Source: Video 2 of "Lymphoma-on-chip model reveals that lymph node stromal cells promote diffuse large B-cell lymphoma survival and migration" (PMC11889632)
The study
The authors build a chip in which a tubular channel lined with primary human lymphatic endothelial cells (LECs) runs through a collagen type I hydrogel (5 mg/mL). The gel holds human diffuse large B-cell lymphoma (DLBCL) cells, line OCI-Ly18, with or without lymph node fibroblastic reticular cells (FRCs). They test what these stromal cells do to the lymphoma cells.

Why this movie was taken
It is the condition without FRCs, to be compared with chips that contain them. Red is CellTracker Deep Red, a dye loaded into the DLBCL cells before seeding; it can fade as cells divide. The grey background is not explained, but is probably transmitted light. Single panel, confocal time-lapse; in the matching figure the vessel lies at the top of the image. A scale bar (bottom left) and a clock with a rainbow time scale (bottom right, starting at 0) are printed but hard to read. Frame interval, total duration and day of culture are not stated.

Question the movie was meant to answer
Do the labelled lymphoma cells move in the gel without FRCs, and if so, how and in what direction relative to the vessel?

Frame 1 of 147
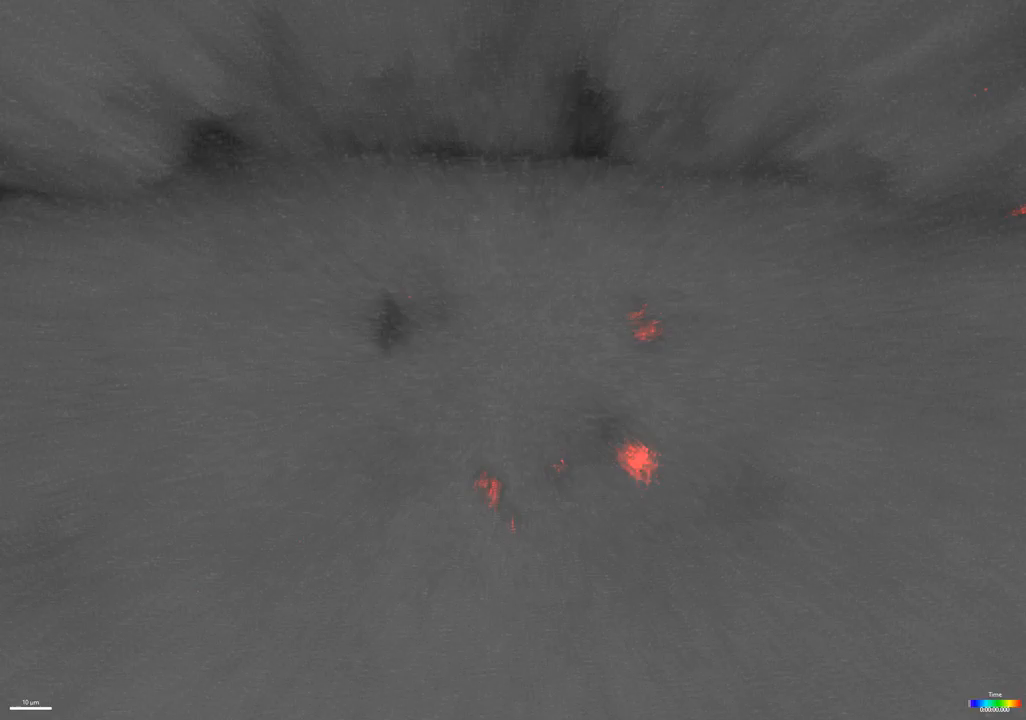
This chip models the edge of a lymphoma-bearing lymph node: a lymphatic endothelial tube runs through dense collagen I holding OCI-Ly18 B-lymphoma cells. The dark, uneven boundary across the top is probably the vessel wall, with the gel below it.

In other work, B cells crawl through collagen in an amoeboid way. Actomyosin contraction pushes the soft cell body through pores with little adhesion, and the nucleus limits how small a gap it can pass. At 5 mg/mL the pores are probably tight. In lymph nodes, FRCs supply guidance and survival signals such as CXCL12, CCL19/CCL21 and BAFF, plus a network to crawl along. Here they are absent, leaving the LECs (a known source of CCL21), the medium and the lymphoma cells themselves to provide cues. The movie tests whether the cells have motility of their own, and whether it is biased toward the vessel.

At the start, a few dye-loaded cells or fragments lie scattered in the gel, mostly well away from the wall. The brightest is compact and about 10 µm across if the scale bar reads 10 µm, as expected for one lymphoma cell. The others are dim and patchy, perhaps from dye dilution by division, uneven loading, damage or lying out of focus. One frame cannot show movement.

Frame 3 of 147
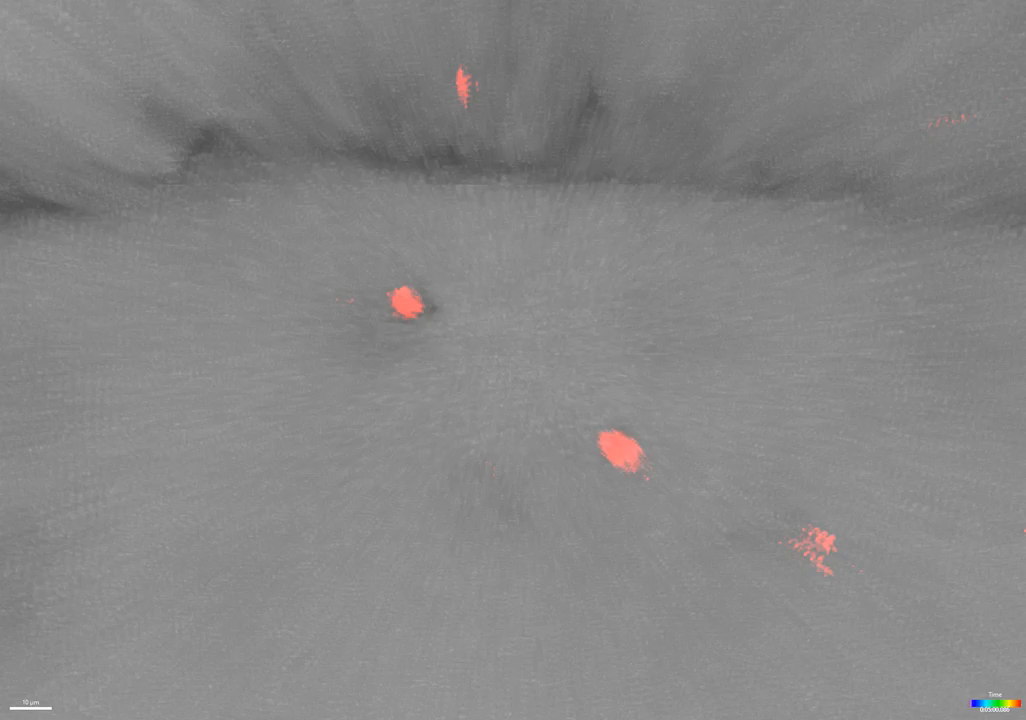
The lymphoma cells cannot yet be shown to migrate, because most of the change is too abrupt to be crawling. Over five minutes by the clock, some dye-loaded cells fade almost to nothing and others become bright, including one beyond the vessel boundary, while the background brightens and the boundary shifts. A change in focal depth or display is the likeliest cause. The cells have not left: the bright cell now nearest the wall lies where there was a shadow and a trace of dye before, and faint flecks remain close to where dim cells lay. This also makes dye dilution by division a poor explanation for the earlier dim patches. A weak dye signal now appears about 14 µm beside the nearest-wall cell, and the authors' dye-only view of this field shows it to be a second, fainter cell or fragment.

The brightest cell shifts about 5 µm, obliquely toward the vessel, and looks more oval. That could be amoeboid polarisation, but two fainter cells nearby shift 3–4 µm in much the same direction. A shared shift during a depth change is better explained by the view than by crawling, and one step does not show directional bias.

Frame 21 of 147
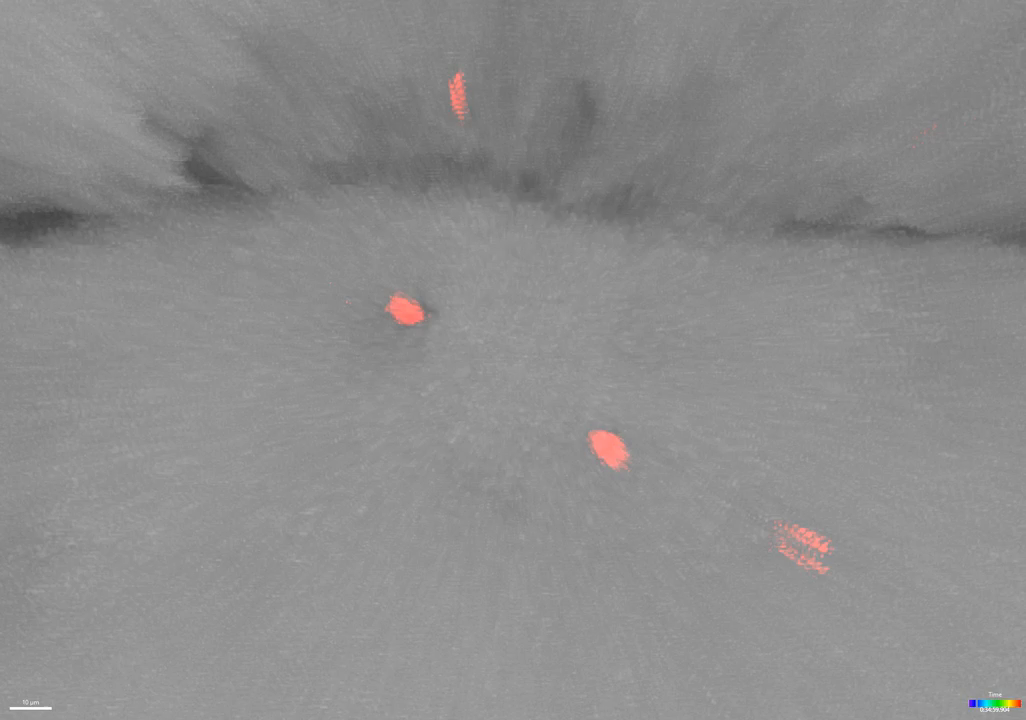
The lymphoma cells are essentially staying put in the collagen, and what movement there is looks passive. Over 30 minutes by the clock, the nearest-wall cell shifts 1.7 µm and the brightest and deepest-lying cells about 3 µm each. That is roughly 0.1 µm/min or less, far below the 7.9 µm/min averaged by B cells in mouse lymph-node follicles [PMC9627044]. The dyed objects also draw closer together by about 3%, as if the whole sample were receding in the perspective view or the gel were compacting. Independently crawling cells would not do this in step. Their oval shapes follow the radial streaking of the 3D view, so they are poor evidence of polarisation.

The main change is at the vessel. Its boundary moves about 4 µm toward the gel along most of its length and about 9 µm along one flank, becoming arched. The nearest-wall cell is therefore, if anything, slightly closer to the wall, but because the wall came nearer. Endothelial sagging, gel settling or a depth change could each do this.

Both bright cells stay compact and keep their dye, with no lasting protrusion or division visible. Tight collagen pores, weak chemokine cues or low intrinsic contractility could each explain this; the lack of FRCs is only one possibility.

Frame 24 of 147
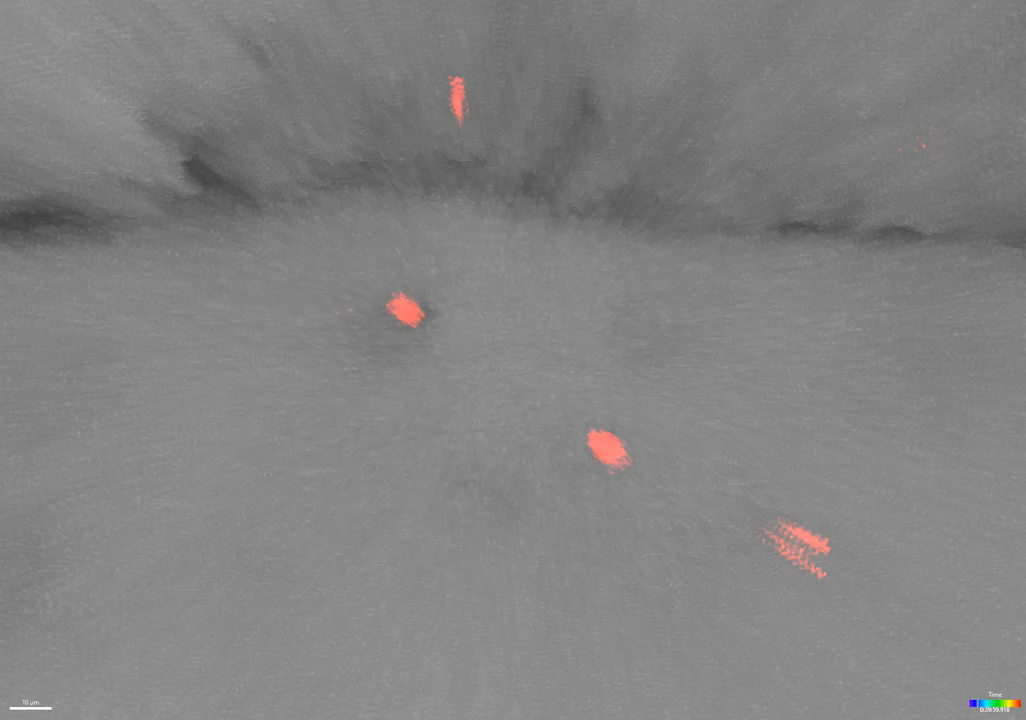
The lymphoma cells remain parked in the collagen: over another five minutes by the clock, neither compact cell moves measurably (less than about 0.5 µm). An actively crawling B cell would typically cover many micrometres in that time, so the pause now extends to both cells and still shows no bias toward the vessel. They keep their dye and smooth outline, which suggests intact membranes but does not tell us whether their actomyosin cortex is active; small contractions without traction would leave a cell in place.

The patchy cell deepest in the gel gains about 3 µm of faint signal on one side while its main body stays put. This could be a small protrusion, but the signal spreads along the view's radial depth streaks, so a slight change in depth or dye detection is more likely. The dye-loaded object beyond the wall shifts only about 1 µm, within the passive drift noted before.

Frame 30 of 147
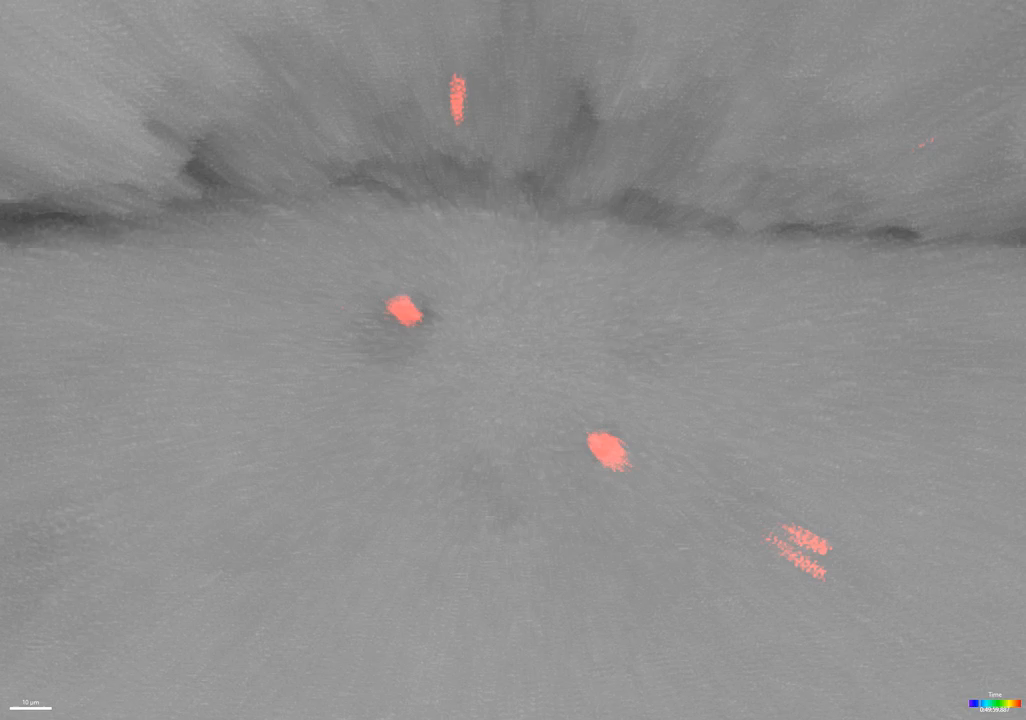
The lymphoma cells still do not migrate. Over ten more minutes by the clock, both compact cells stay within about 0.5 µm of where they were, nearest-wall cell included. The pause now spans most of the movie so far, with no bias toward the vessel. The nearest-wall cell's outline lengthens slightly and then shortens without moving its centre. This could be weak cortical contraction without traction, but it is no larger than the flicker in dye detection.

The patchy, deep-lying cell did not build on its faint side signal, which weakens the protrusion reading. Its dye now shows as two bands with a gap between them, but the overall outline hardly changes, so this is probably patchy detection rather than division.

The vessel boundary has also stopped sinking toward the gel. Its shadows change in darkness from place to place but shift by no more than about 0.6 µm, so neither the endothelium nor the gel edge shows clear reshaping in this interval. The earlier settling has evidently slowed.

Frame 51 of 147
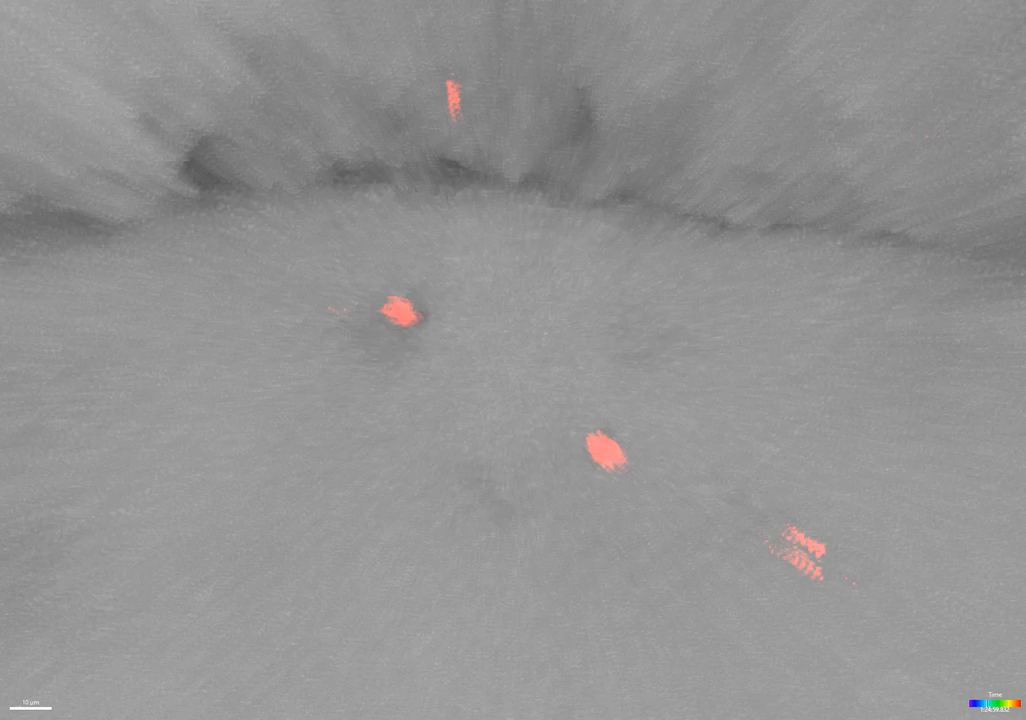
The lymphoma cells stay parked for another 35 minutes by the clock. The nearest-wall cell shifts only about 1 µm, along the wall rather than toward it, and the brightest cell about 0.7 µm. The dye-loaded object beyond the wall drifts a similar distance in the same direction, so passive movement of the gel or sample explains this better than crawling. A pause this long makes a brief rest between migration steps less likely. The cells probably lack either polarised contraction or enough grip to squeeze through the collagen, but which is untested here. Both compact cells still hold their dye, and neither divides.

The faint dye specks beside the nearest-wall cell come and go near the detection limit, but they lie where the dye-only view of this field shows a separate, fainter cell or fragment. They are therefore not a protrusion or freshly shed material.

The vessel boundary changes most. It becomes slightly more arched, its shadow thins along one flank, and near the middle a compact dark body about 10 µm wide becomes distinct and stays in place. Its size would suit a rounded LEC or an unlabelled cell at the vessel edge, but without a marker an existing contour coming into focus could look the same. The lymphoma cells show no matching displacement.

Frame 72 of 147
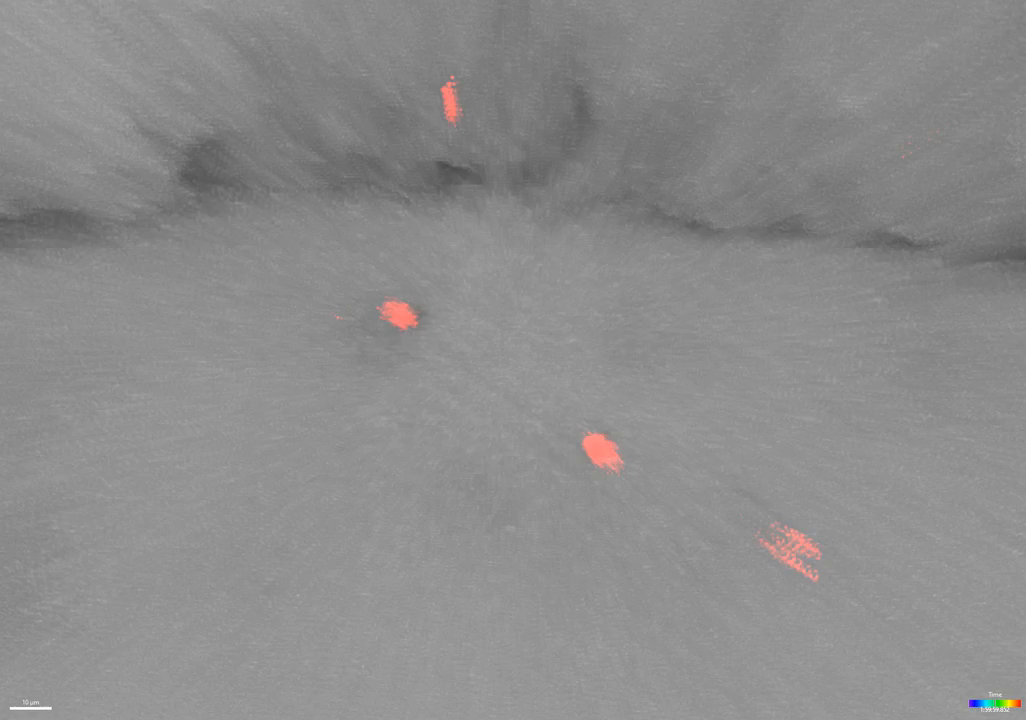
The lymphoma cells are still parked two hours into the recording by the clock. Over these 35 minutes both compact cells shift only about 1 µm, in roughly the same direction as the dye-loaded object beyond the wall. This shared shift points again to slow drift or gel creep, and a cell crawling by itself would not need to match its neighbours. Both cells keep their dye and compact outline, arguing against gross membrane rupture, so immobility need not mean death. They may be viable but confined, or lack the cues to polarise.

The patchy, deep-lying cell's two dye bands partly fill in, which supports patchy detection over division. A faint speck reappears beside the nearest-wall cell in its former place, as expected of the dimmer neighbour hovering at the detection limit; that neighbour stays put too.

At the vessel boundary, the compact dark body near the middle stays dark and in place, while the shadow next to it fades and one flank darkens. A structure that keeps its size and position for this long is more likely a real cell or fold at the endothelial edge than a passing focus change, but what it is remains unknown.

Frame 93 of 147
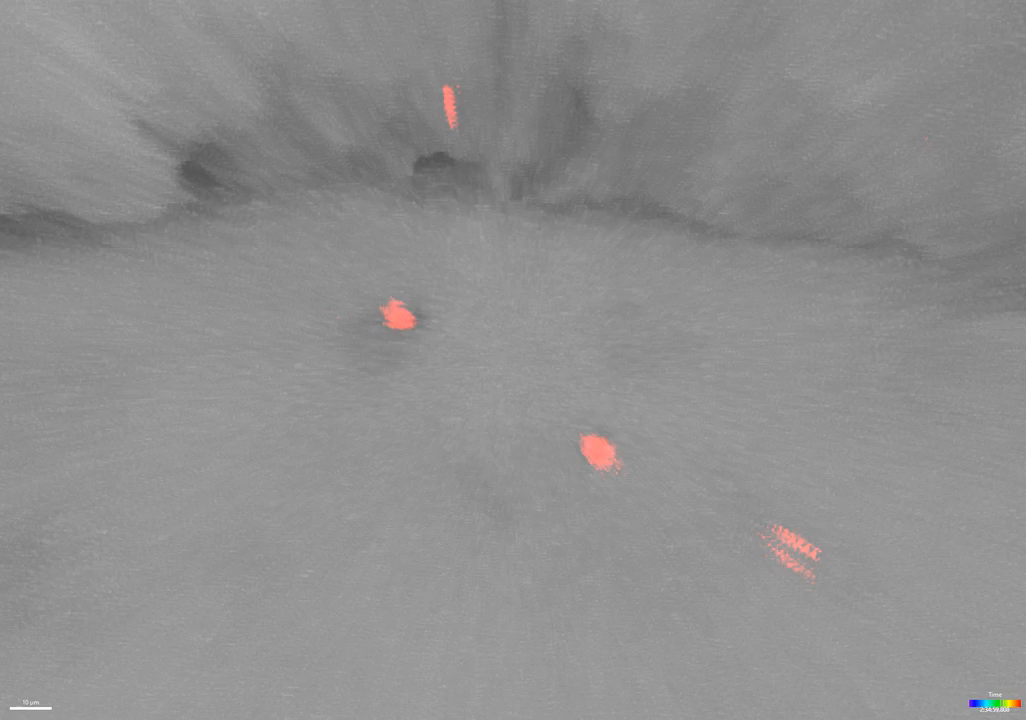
The lymphoma cells still do not migrate after 35 more minutes, about 2 h 35 min by the clock. The nearest-wall cell's centre shifts about 0.4 µm and the brightest cell about 0.6 µm, with neither moving toward the vessel. The object beyond the wall shifts 1 µm. These shifts differ a little in direction but are close to measurement noise and fit the same slow, shared convergence as before, so they do not indicate crawling. Sustained confinement or missing polarising cues remain plausible, and neither cell divides or loses its dye.

The nearest-wall cell ends with a small bump facing the vessel. A bleb pushed out by cortical pressure is possible, but its edge has flickered this much before. The deep cell's dye splits into bands again without its halves separating, which still argues against division.

The dark body at the vessel boundary stays in place for most of the interval, then in the final five-minute step its darkest part jumps about 6 µm along the wall and 1–2 µm away from the gel. No dyed cell moves with it, so sample drift alone does not explain it. An LEC or unlabelled cell may be reshaping or shifting there, but a local focus change could also move the darkest spot.

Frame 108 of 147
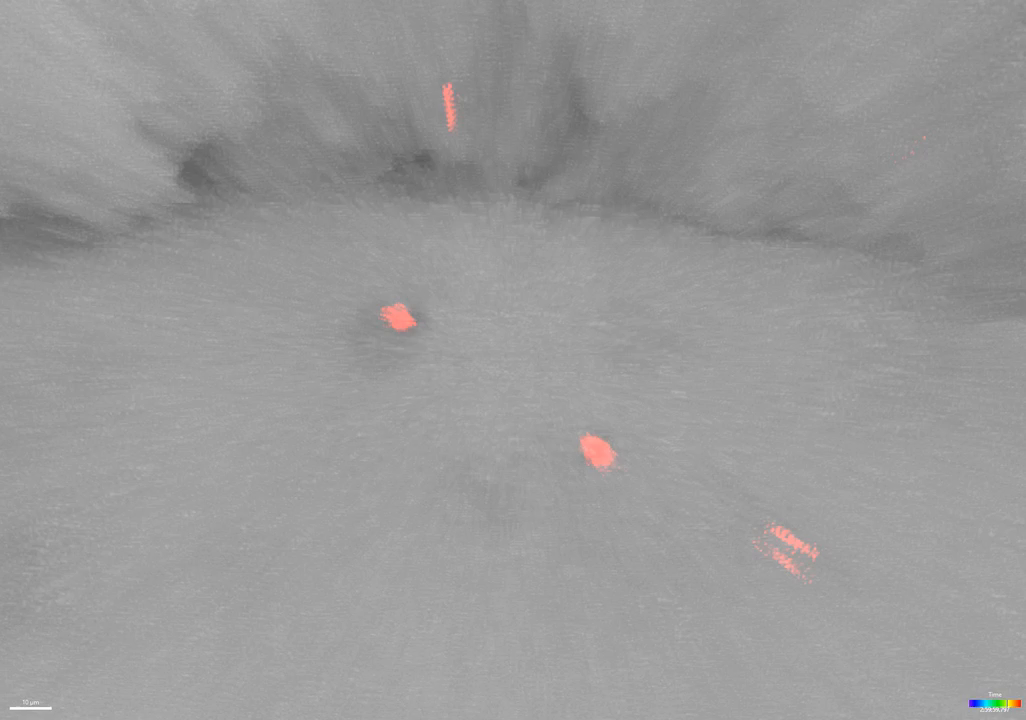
The lymphoma cells remain parked in the collagen at about three hours by the clock. Over these 25 minutes both compact cells' centres shift by less than 1 µm, and neither moves toward the vessel. This fits cells held by the matrix or lacking polarised contraction; with no FRCs in this chip, their absence cannot be named as the cause from this movie alone. Neither cell divides, which says little about growth, since lymphoma lines typically take about a day or more per cycle.

The nearest-wall cell loses its vessel-facing bump early and makes no advance there, so the bump was not the start of a migration step. A brief bleb remains possible, but blebs often cycle within a minute or two, too fast to follow at this sampling. The deep cell's bands fluctuate without separating.

The dark body at the vessel boundary moves back along the wall, then out again by up to 9 µm, weakening and ending diffuse. Such quick reversals while the dyed cells hold still suit flickering contrast or a locally active edge, such as a ruffling LEC, better than a cell steadily migrating along the wall. The two cannot be separated without an endothelial label.

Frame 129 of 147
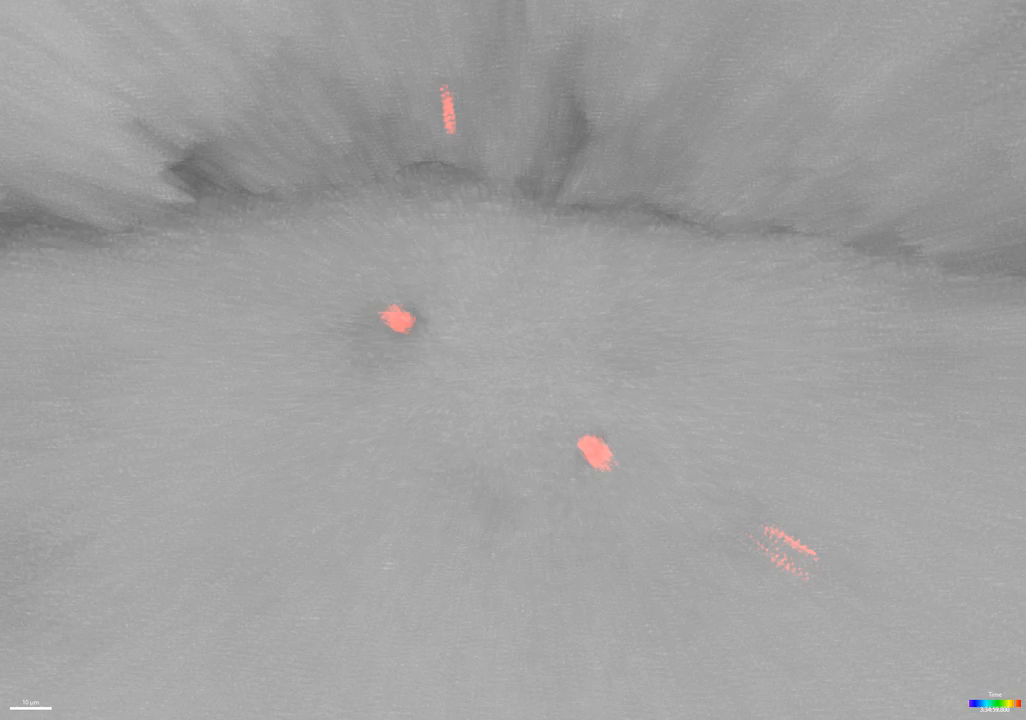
The lymphoma cells remain confined, now about 3 h 35 min into the recording by the clock. Over these 35 minutes the nearest-wall cell shifts about 0.4 µm and the brightest about 0.3 µm. The dye-loaded object beyond the wall shifts about 0.9 µm and the central vessel edge similarly, toward the gel, so the cell is not retreating from the vessel; passive drift or gel creep again explains this better than crawling. Neither compact cell divides or loses its dye, and edge flicker never becomes a sustained protrusion. The deep cell's bands thin without separating, probably reflecting weak detection.

The vessel edge changes more. Early on, the dark body resolves into a rounded arch about 13 µm wide, bulging away from the gel. Its top stays at the same height while it widens irregularly to nearly 20 µm and pales. A neighbouring shadow also darkens. An LEC bulging, then spreading or partly detaching, would look like this, which makes endothelial reshaping worth keeping in mind; but changing focus on an existing contour could look the same, and without an LEC marker its identity is unknown.

